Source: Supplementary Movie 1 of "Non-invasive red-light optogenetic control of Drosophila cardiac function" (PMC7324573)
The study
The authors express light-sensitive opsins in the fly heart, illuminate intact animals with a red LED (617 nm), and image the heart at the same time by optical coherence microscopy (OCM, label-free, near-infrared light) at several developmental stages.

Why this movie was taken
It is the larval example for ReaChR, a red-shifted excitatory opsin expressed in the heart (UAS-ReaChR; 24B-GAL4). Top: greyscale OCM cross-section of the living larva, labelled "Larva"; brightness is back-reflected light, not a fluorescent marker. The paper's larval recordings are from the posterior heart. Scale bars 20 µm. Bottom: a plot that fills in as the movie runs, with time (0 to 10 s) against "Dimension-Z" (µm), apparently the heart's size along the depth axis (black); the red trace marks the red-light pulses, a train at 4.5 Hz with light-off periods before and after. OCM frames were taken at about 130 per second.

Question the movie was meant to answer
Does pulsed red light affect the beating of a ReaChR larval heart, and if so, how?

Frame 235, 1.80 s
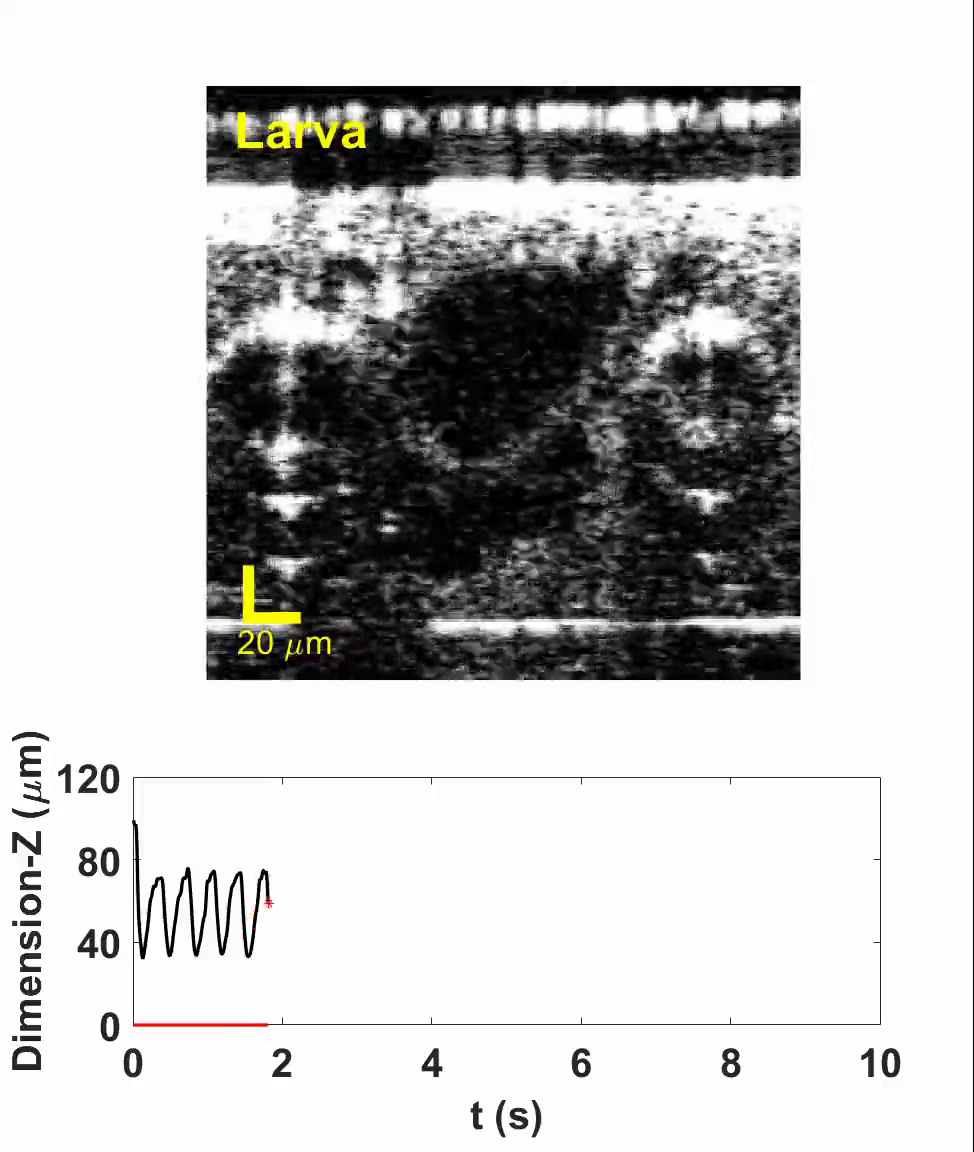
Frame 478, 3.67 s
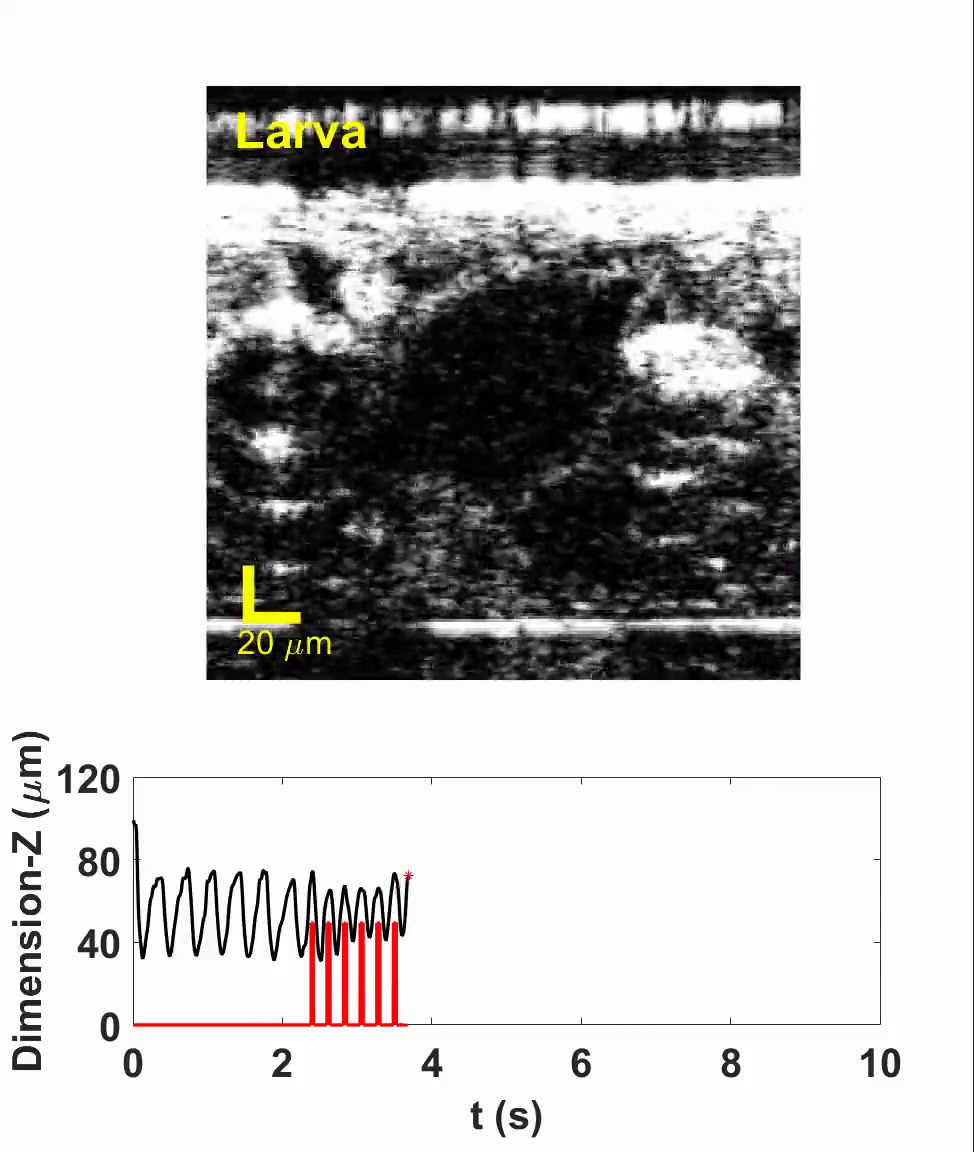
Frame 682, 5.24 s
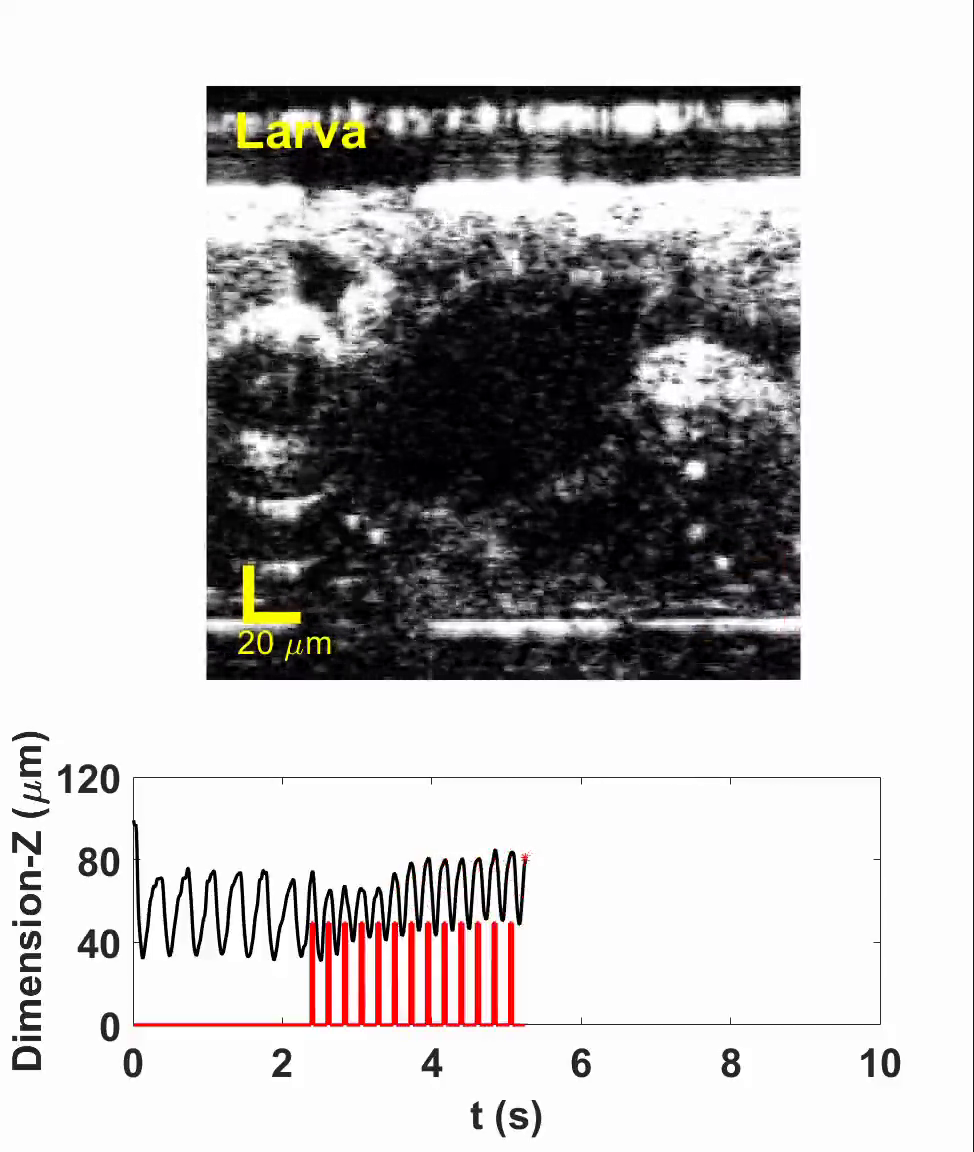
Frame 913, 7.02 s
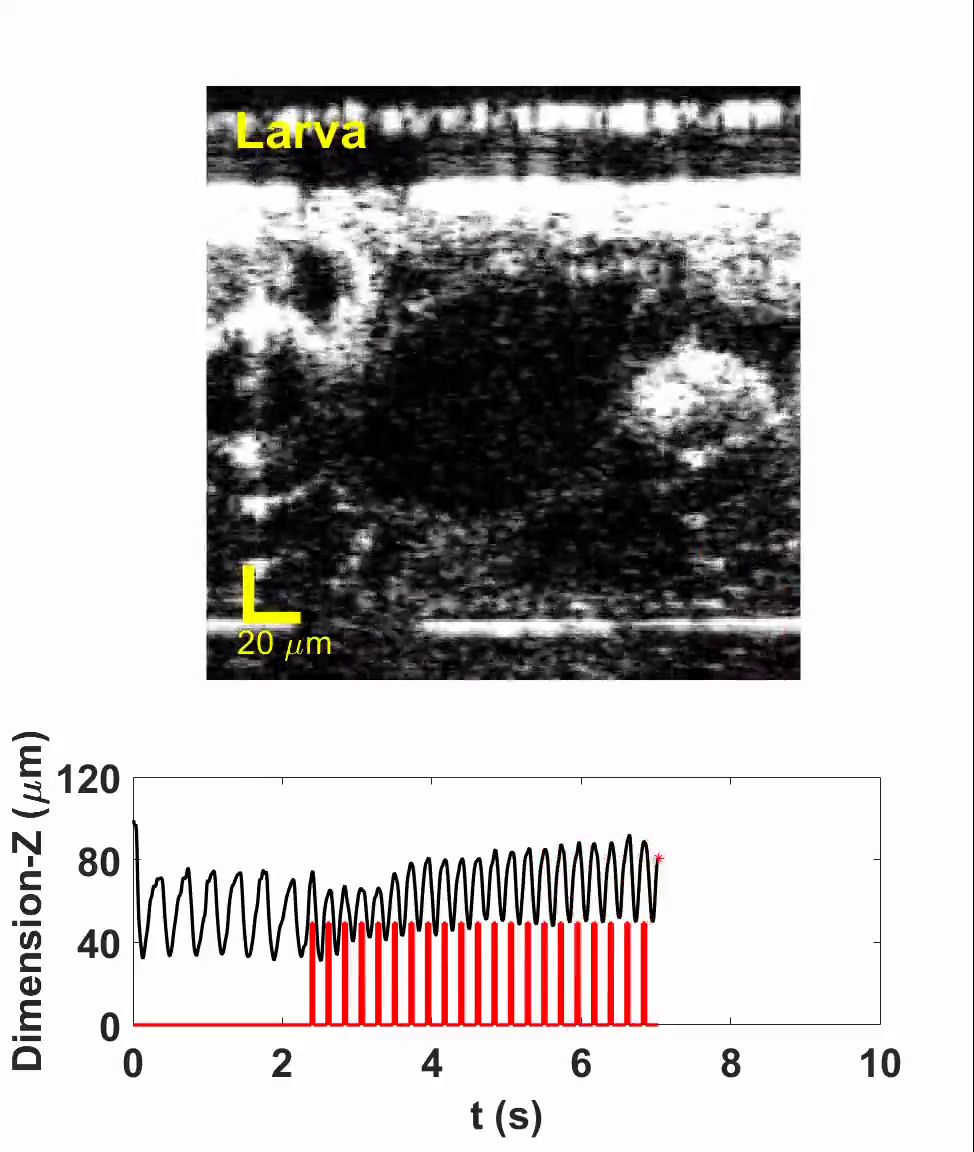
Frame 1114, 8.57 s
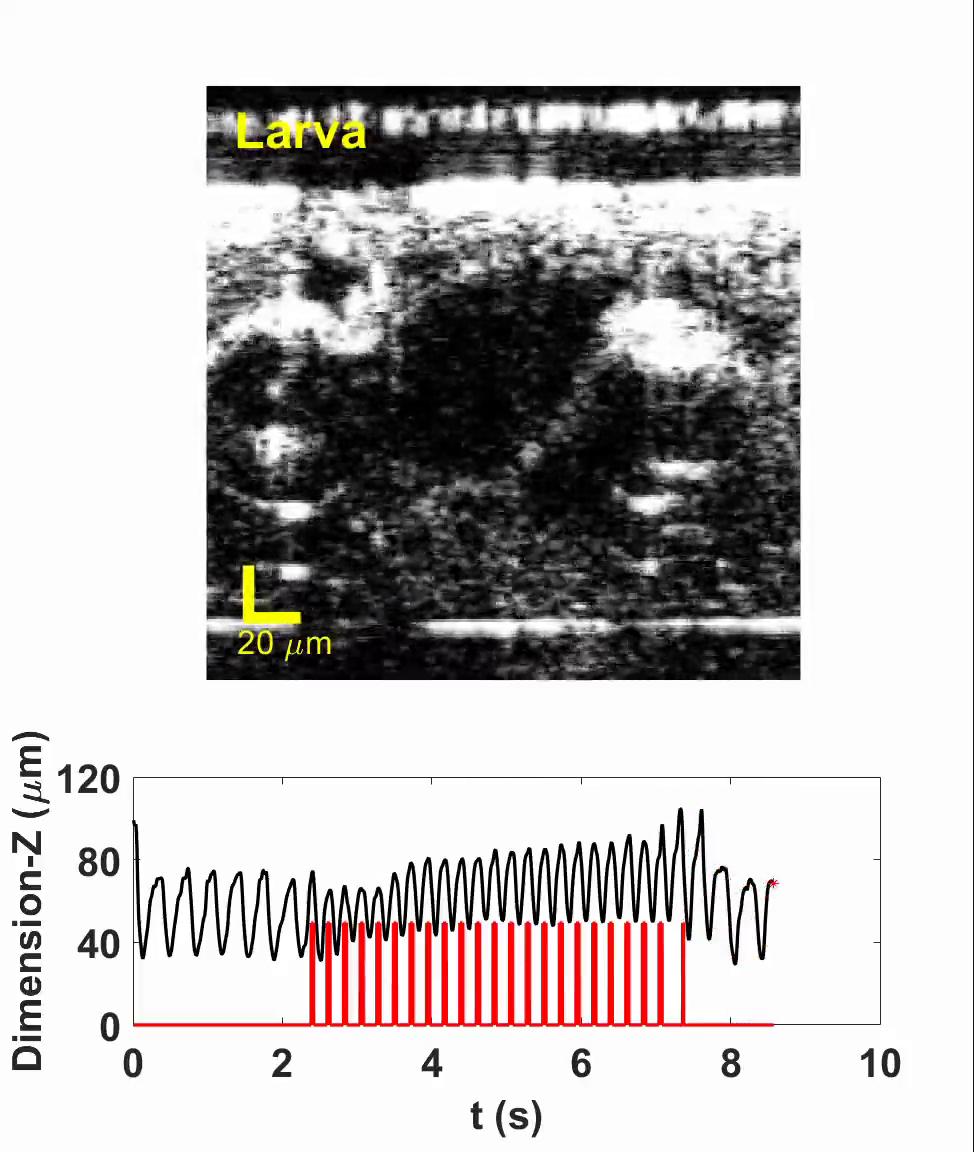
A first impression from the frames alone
Non-cardiac tissue beside the heart is held in a nearly fused, light-locked pull, with a hold time just longer than the pulse interval. Seen: within about 0.25 s of the first pulse (about 2.4 s) this trachea sinks roughly 9 µm. It stays down with little beat-to-beat ripple. It springs back briefly only when the gap before the last pulse lengthens from 0.22 to 0.32 s, sinks again after that pulse, and is released near 7.62 s. The cuticle stays still. Known (cited in the notes): 24B-GAL4 also drives in body-wall muscle, and alary muscles loop around tracheal branches and join the heart's matrix. Inference: alary or body-wall muscle gives a twitch lasting about 0.25 s, so 4.5 Hz fuses it while the heart still relaxes fully between pulses. The optical pacing would then also change the heart's suspension. Against opsin specificity, the notes record nearby tissue also sinking under red light in the NpHR larval movie.

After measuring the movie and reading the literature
Tissue beside the paced heart shifts with light
In one fly larva whose heart was paced with red light, an air tube beside the heart was drawn down and held until the pulses stopped, perhaps because other muscles carrying the opsin also contracted.

The decisive experiments, changing the pulse rate and using heart-only or opsin-free larvae, are not in these files. The cause is therefore untested. One ordering test that was possible came out weak: the trachea does not clearly move before the heart at the first pulse.

What is seen is solid for one trachea in one larva. While the light pulses run, its bright cap goes from 116.9 µm to about 122 µm deep, then creeps to 131 µm; after the train it returns to 117 µm. The cuticle hardly moves. The telling event is one late pulse. In that single long interval (about 0.30 s) the trachea springs up 6.7 µm, starting 0.25-0.28 s after the previous pulse and before the late one. None of the 21 regular intervals shows more than 3.4 µm. It is pulled down again and finally released 0.28-0.30 s after the last pulse began. By eye the heart keeps beating through the train.

A muscle contraction lasting slightly longer than the pulse interval would do this. Opsins under the same driver are known to work in larval body-wall muscle (PMC6789470), and changes in the image suggest tissue also slid through the imaging plane. But no muscle is visible, so body wall and alary muscle cannot be told apart.

Several results count against this reading. The cap was already sinking slightly before pulse 1. Its depth left the baseline scatter only after the heart had narrowed. The reversal at the late pulse coincides with the heartbeat. Late ripple may be noise. Sinking repeats in 1 of 2 other ReaChR movies, but the sharp hold time in 0 of 2: the early pupa stays down between pulses about 0.33 s apart. Neighbouring tissue also moves in 2 of 2 NpHR larvae, in different directions, so stopping or changing the heartbeat may itself move tissue.

The source paper plots related shifts without remark in the passages read: 2 of 3 train starts in a ReaChR larva and 3 of 3 trains in an early pupa, with none in single wild-type traces. Fig. 3 was not opened.

I put light-driven non-cardiac muscle at about 58%, passive effects of changed beating at about 24%. This is a likely side effect of a broad driver, useful as a caution about heart-size traces, not new muscle biology. The first check is one larva paced at 1 to 6 Hz with the trachea in view, beside heart-only and opsin-free larvae.

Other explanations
(a) Passive result of altered beating or heart filling, about 24%. For: neighbouring tissue also shifts when NpHR merely stops the heart (2 of 2); the movie's plot shows the largest heart size (above 100 µm) at the late pulse and release; reversal at frame 961 coincides with heart narrowing; depth at pulse 1 departs clearly only after the heart narrows. Against: normal beats do not pull the trachea down, and a size change that grows gradually does not easily give a release within one missed interval. (b) Larval tensing or startle, about 12%. For: 2 of 2 NpHR larvae shift, and the cap was already sinking just before pulse 1. Against: release and return around a single late pulse; wild-type larva in Fig. 2a drifts but has no block shifts. (c) Artefact (stage drift, splice, reflectivity change), about 6%: cuticle still and heartbeats continuous, but out-of-plane sliding can mimic depth change. (d) Alary versus body-wall muscle: not separable. Alary muscles loop around tracheae and join the heart, but have been described as slow or non-contractile.

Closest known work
PMC6789470 (passages opened) is nearest: same 24B-GAL4 driver and NpHR stock #41752; light hyperpolarises larval body-wall as well as cardiac muscle. Already known, therefore: this driver's opsins work outside the heart. Left as new: movement of tissue beside an intact paced heart and its release in a long pulse gap, in one larva. PMC4758921 (passages): 24B>ChR2.XXL in filleted larval hearts; passages read mention no body-wall contraction. PMC6176052 (passages): depolarising channel in motoneurons shortens larvae to about 80%, inhibitory one lengthens them. PMC13183466 (passages): pulsed motoneuron opsin drives body-wall contraction. PMC10822924 (passages): alary muscle, trachea and heart anatomy. PMC7324573 is the source.

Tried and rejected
Single 9 µm step: rejected (fast 5-7 µm plus creep to about 14 µm). Fully ripple-free hold: rejected for pulses 2-5 and sideways motion; undecided late in the train because no noise floor was measured. Trachea clearly leading the heart: withdrawn, evidence is at the limit of timing and baseline scatter. Opposite-sign test with NpHR: failed, Movies 5 and 8 differ in direction. Stage drift: rejected by the still cuticle. General 0.25-0.3 s hold: not supported beyond this larva; the early pupa does not release in about 0.33 s. Movie 2 light times came from its plot because the red square was not found. Search for larval twitch times gave only vertebrate papers.

